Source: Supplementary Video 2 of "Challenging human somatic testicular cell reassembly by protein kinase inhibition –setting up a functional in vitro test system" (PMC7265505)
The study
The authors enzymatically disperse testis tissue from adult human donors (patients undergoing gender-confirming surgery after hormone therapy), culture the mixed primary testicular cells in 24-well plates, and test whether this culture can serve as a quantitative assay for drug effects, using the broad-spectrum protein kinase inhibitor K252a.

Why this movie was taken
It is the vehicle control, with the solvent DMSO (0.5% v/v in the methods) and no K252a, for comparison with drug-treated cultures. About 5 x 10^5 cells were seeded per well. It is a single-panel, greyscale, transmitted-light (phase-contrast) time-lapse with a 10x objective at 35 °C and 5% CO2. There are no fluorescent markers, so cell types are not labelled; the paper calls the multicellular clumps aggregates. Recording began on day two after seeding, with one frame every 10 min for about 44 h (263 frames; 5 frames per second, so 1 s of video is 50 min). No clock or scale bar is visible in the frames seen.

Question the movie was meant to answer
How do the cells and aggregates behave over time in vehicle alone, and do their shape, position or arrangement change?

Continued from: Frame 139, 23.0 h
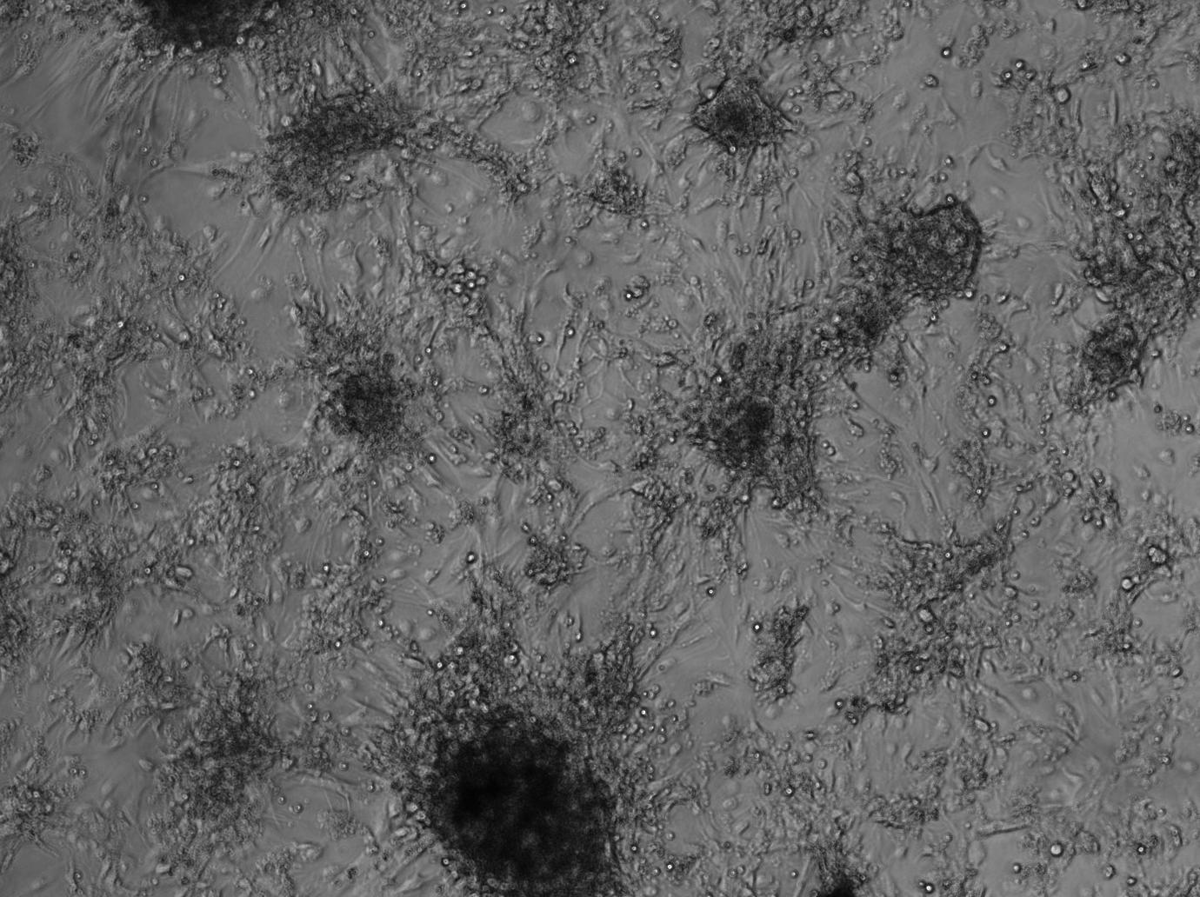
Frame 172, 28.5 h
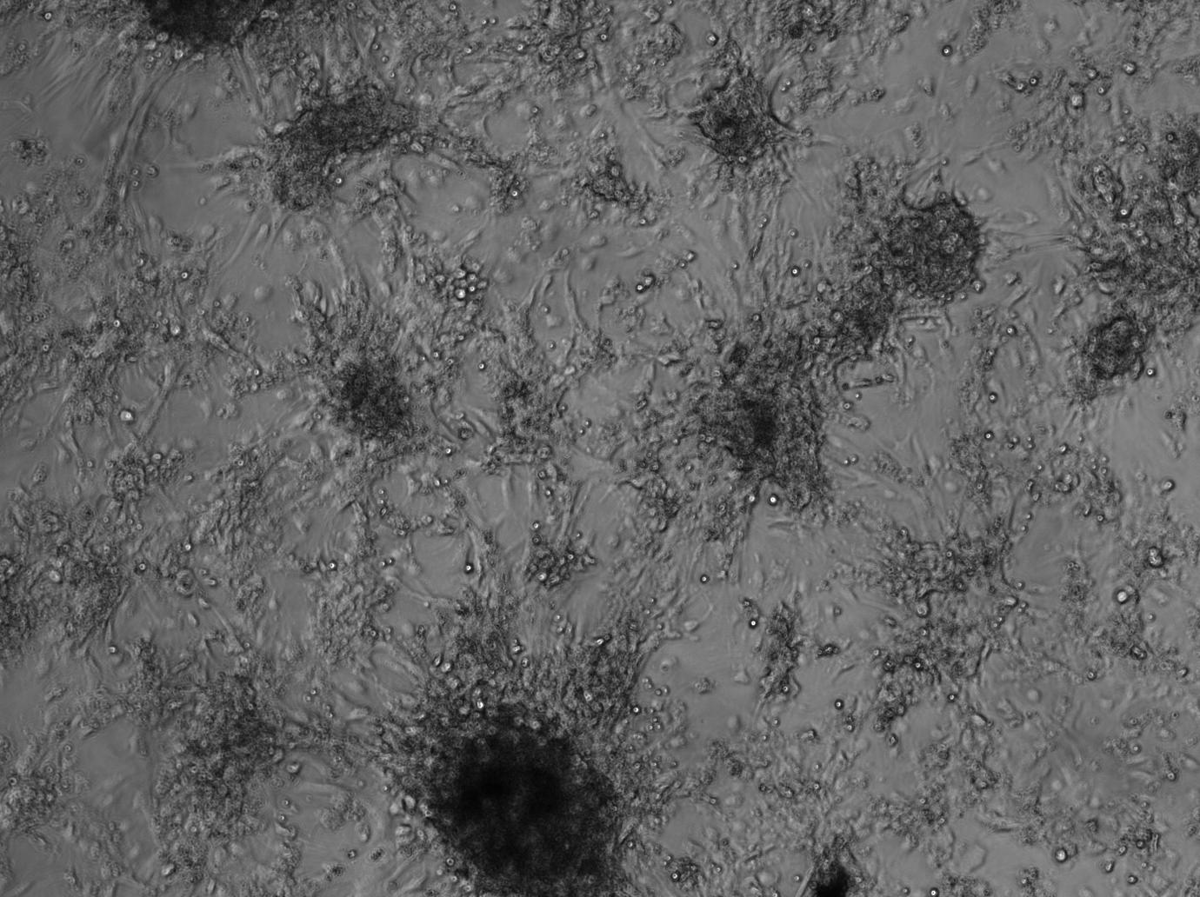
Several aggregates now become paler, as if piled cells were relaxing into thinner layers. The upper cluster and the core left of centre lose roughly a fifth and a seventh of their optical density, the latter growing longer again, and the central core begins to follow. The upper-left aggregate flattens into a bar. Weaker cell–cell adhesion or spreading on the plastic would do this; loss of cells could too. The largest mass remains opaque.

Local shape changes continue on top of this. The ball across the gap from the lobed mass loosens and then rounds up again, separating more clearly from the loose cells above it, so its cells can repeatedly tighten their contacts. The outer lobe becomes rounder again, and its neck to the central aggregate stays broad and filled. Thin processes reappear across its far-side gap, so losing the earlier ones did not end bridging there. Between the central aggregate and the shoulder of the largest mass, long cells form a more continuous, aligned band, clearest from about 26.7 h, yet the gap does not shorten. Migration and integrin adhesion probably renew these bridges, while attachments to the plastic balance any actomyosin pull.

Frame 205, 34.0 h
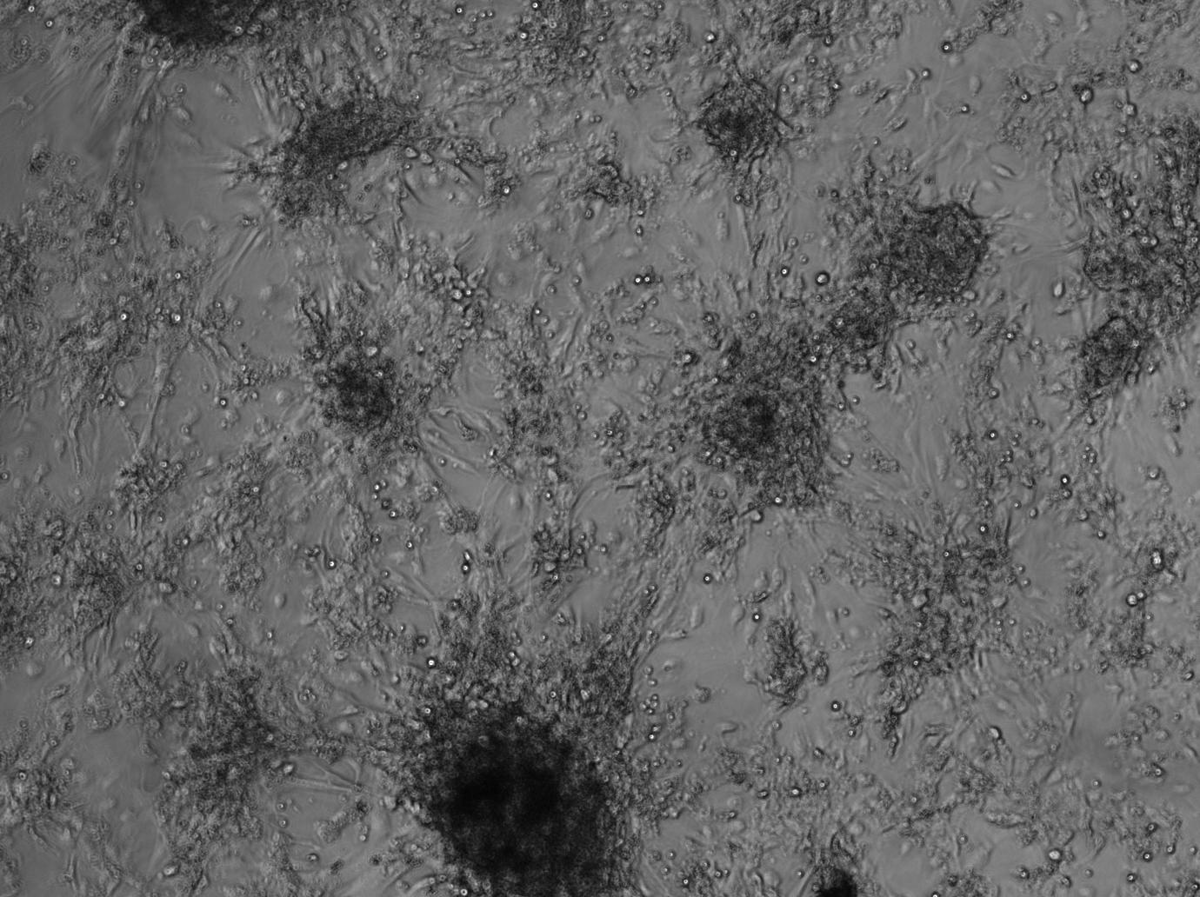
Cells are consolidating some bridges while the central core goes on thinning. Long cells between the central aggregate and the shoulder of the largest mass gather into a narrower, straighter strand with a smooth free edge, clearest from about 31.4 h. Shared tension along actin bundles and adhesions probably aligns them, though cells following one another could do the same. The gap does not shorten, so any pull is balanced elsewhere.

The central aggregate's dense core becomes paler, losing about a tenth of its optical density, mostly by about 31.5 h, suggesting that piled cells are spreading into a thinner layer. The small aggregate in its neck stays distinct but broadly joined on both sides, so the row from the central aggregate to the outer lobe remains continuous while the lobe regains corners. The ball across the gap loses its rounded edge and extends a tail below, while the upper cluster stays compact and spiky. Neighbouring aggregates thus still compact and relax out of step in shape, which favours local adhesion and contractility. The paling since about 23 h is shared by several cores, however, so a slower trend across the culture probably runs beneath these local cycles.

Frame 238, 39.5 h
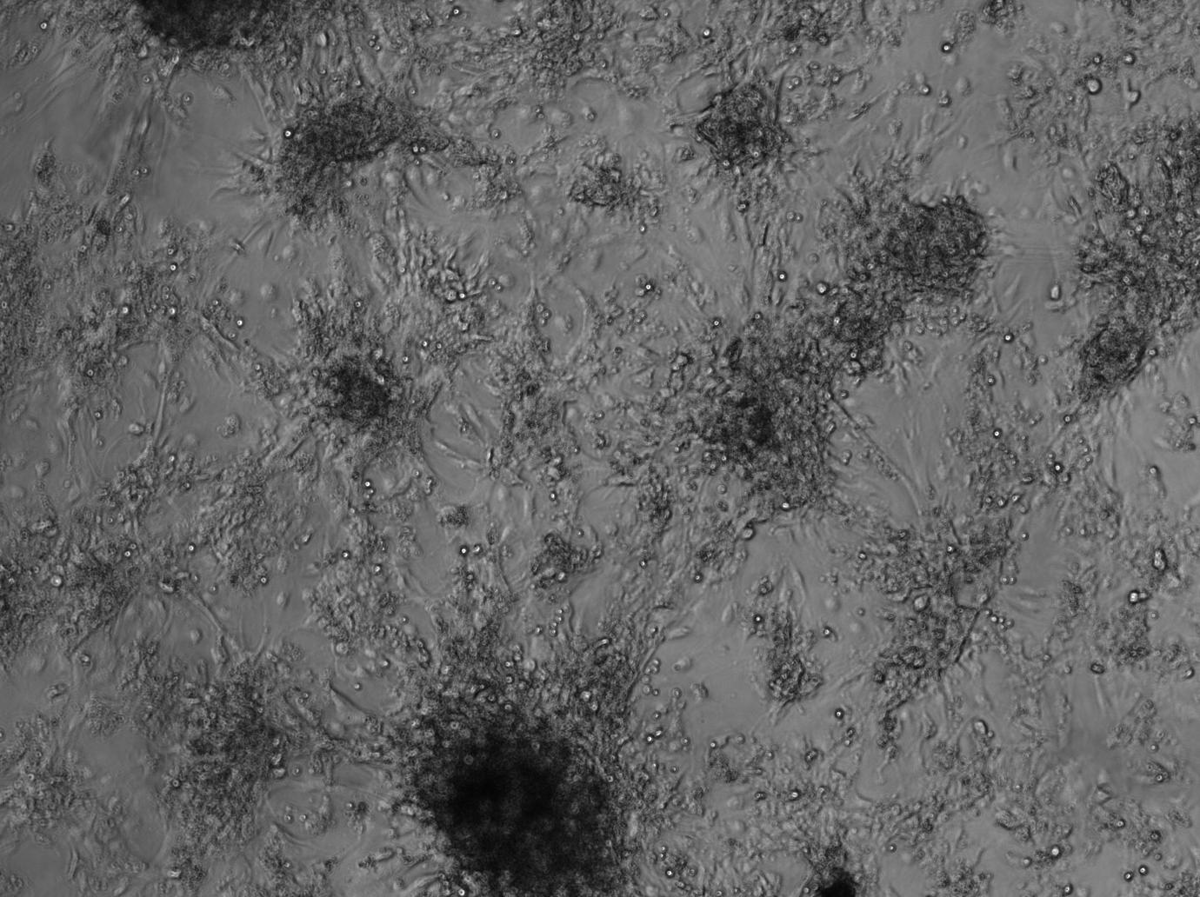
The cells are redistributing bridges rather than drawing the aggregates together. Between the central aggregate and the shoulder of the largest mass, the narrow strand flattens and spreads from about 36.7 h. Its free edge becomes a smooth concave arc reaching the central aggregate's lower margin. Such arcs form in other contractile cultures when edge cells share actomyosin tension between anchored ends, though cells spreading along the margin could also produce one. The narrowing I described at 34 h was therefore temporary, and the gap still does not shorten.

Long, straight processes now extend from the central aggregate toward the lower-right one, and fine ones cross the lobed mass's far-side gap, suggesting stretched, well-attached cells. The small aggregate in the neck remains continuous with both the central aggregate and the outer lobe, so this connection has now lasted since about 20 h, far longer than the looser strands. The upper cluster pales further and keeps its area, while the central core no longer does. In vehicle, thin bridges apparently keep turning over while the broad junction and most aggregate positions hold.

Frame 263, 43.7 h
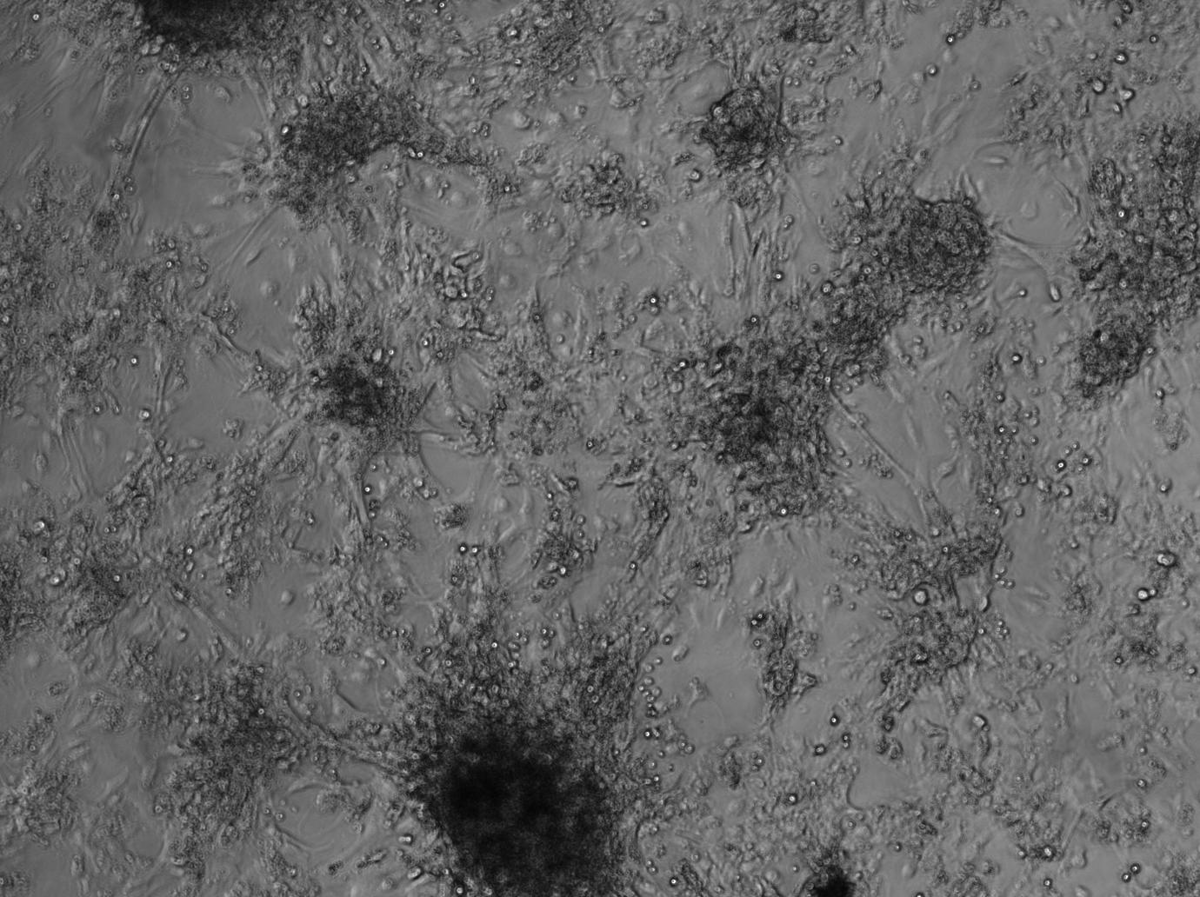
The cells are still dismantling some bridges and reinforcing others. Beneath the central aggregate, the concave free edge keeps its smooth outline until about 40.2 h, then breaks into an irregular margin by about 41.7 h. The band toward the shoulder of the largest mass thins into separate patches, yet the aggregates it joined barely move. The arc was therefore temporary; its cells probably released adhesions or crawled apart, and little recoil suggests other attachments carry the load.

Meanwhile, processes across the lobed mass's far-side gap gather into thicker strands from about 41.7 h, and the mass is drawn into a corner where they attach, consistent with local pulling. The long strand descending from the dense upper-left mass at the field edge, present in some form since the start, is still taut and smooth, so some bridges last far longer than others.

Over the 44 h in vehicle, most aggregates keep their places while their outlines compact and loosen. The lasting changes are the central, small and smooth-edged aggregates joining into one row, its two ends about 15% closer than at 3.3 h, and a paling of many cores. This suggests balanced adhesion and contractility with limited interconnection, although kinase dependence can only be judged against the K252a cultures.

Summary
Mixed testicular cells, already clustered by day two, keep remodelling their aggregates and join a few neighbours, without gathering into one mass. Spread, elongated cells, probably fibroblast- or myoid-like, anchor and bridge the clusters. Cadherin adhesion and actomyosin tension probably compact them, while migration and integrin contacts loosen and link them; none of these molecules was imaged.

By about 3 h two neighbours near the central aggregate had joined into a lobed mass. Cells filled its neck to the central aggregate from about 12 h, mostly at 18–20 h, and this row then stayed continuous, with the central core and outer lobe ending about 15% closer than at 3.3 h. By 13.5 h a string of cells had joined the upper-left aggregate, and by 23 h the cluster beside the largest mass had become its shoulder. The ball across the gap from the lobed mass rounded at 9.8 h, loosened by 13.5 h, rounded again by 18 h and by 28.5 h, and ended loose and elongated. The lower-right aggregate opened up at about 16–18 h. Many cores paled, mainly after about 20–25 h. The bridge from the central aggregate toward the largest mass narrowed at 34 h, formed an arc at 39.5 h and broke up by 41.7 h.

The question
In vehicle, shape and local arrangement change continually, but most positions change little. The 0.0 and 3.3 h frames show two aggregates joining, and those at 9.8 and 23.0 h show the third joining the row. Comparing 0.0 with 43.7 h, the main aggregates are recognisable in nearly the same places, and the largest mass stays opaque. The distance from the central aggregate to the largest mass grew by about 7%, so the approach toward the lobed mass was selective.

The movie answers the descriptive question clearly for this field, but only partly for the culture. It misses the first two days and has no labels or force readout. The study's companion movies, one field each, give context: untreated cells move more and some of their dense masses merge; in 500 nM K252a elongated cells still radiate but the aggregates stay mostly separate; in 5 µM almost nothing moves. This fits a need for kinase activity, but differences in starting density and the lack of replicates prevent a firm comparison, including of DMSO itself with no treatment.

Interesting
First, the thin bridges come and go, whereas the broad neck persists for over 20 h. In rat testicular cultures, peritubular-cell contractions join clusters into cords (PMC3610873), so this row may be an early cord; cells crawling into the gap could look similar. I am fairly sure of the joining, unsure of the cause. Actin and cadherin reporters, with brief myosin inhibition, would test it.

Second, bridges disappear with little recoil, whereas the lobed mass becomes cornered where strands attach (41.7–43.7 h). Some bridges may bear load while others mainly carry migrating cells. Confidence is moderate to low; laser cutting and traction-force microscopy would distinguish them.

Third, outlines compact and loosen out of step, yet most cores pale together, while cores in the untreated and both K252a movies mostly darken. Cells spreading into thinner layers or leaving the cores could explain it, and DMSO, field or donor could contribute. I am fairly sure of the paling in this field, but the explanation is a guess. Confocal height measurements in replicate wells, with staining for SOX9, α-smooth muscle actin and laminin, would test it.

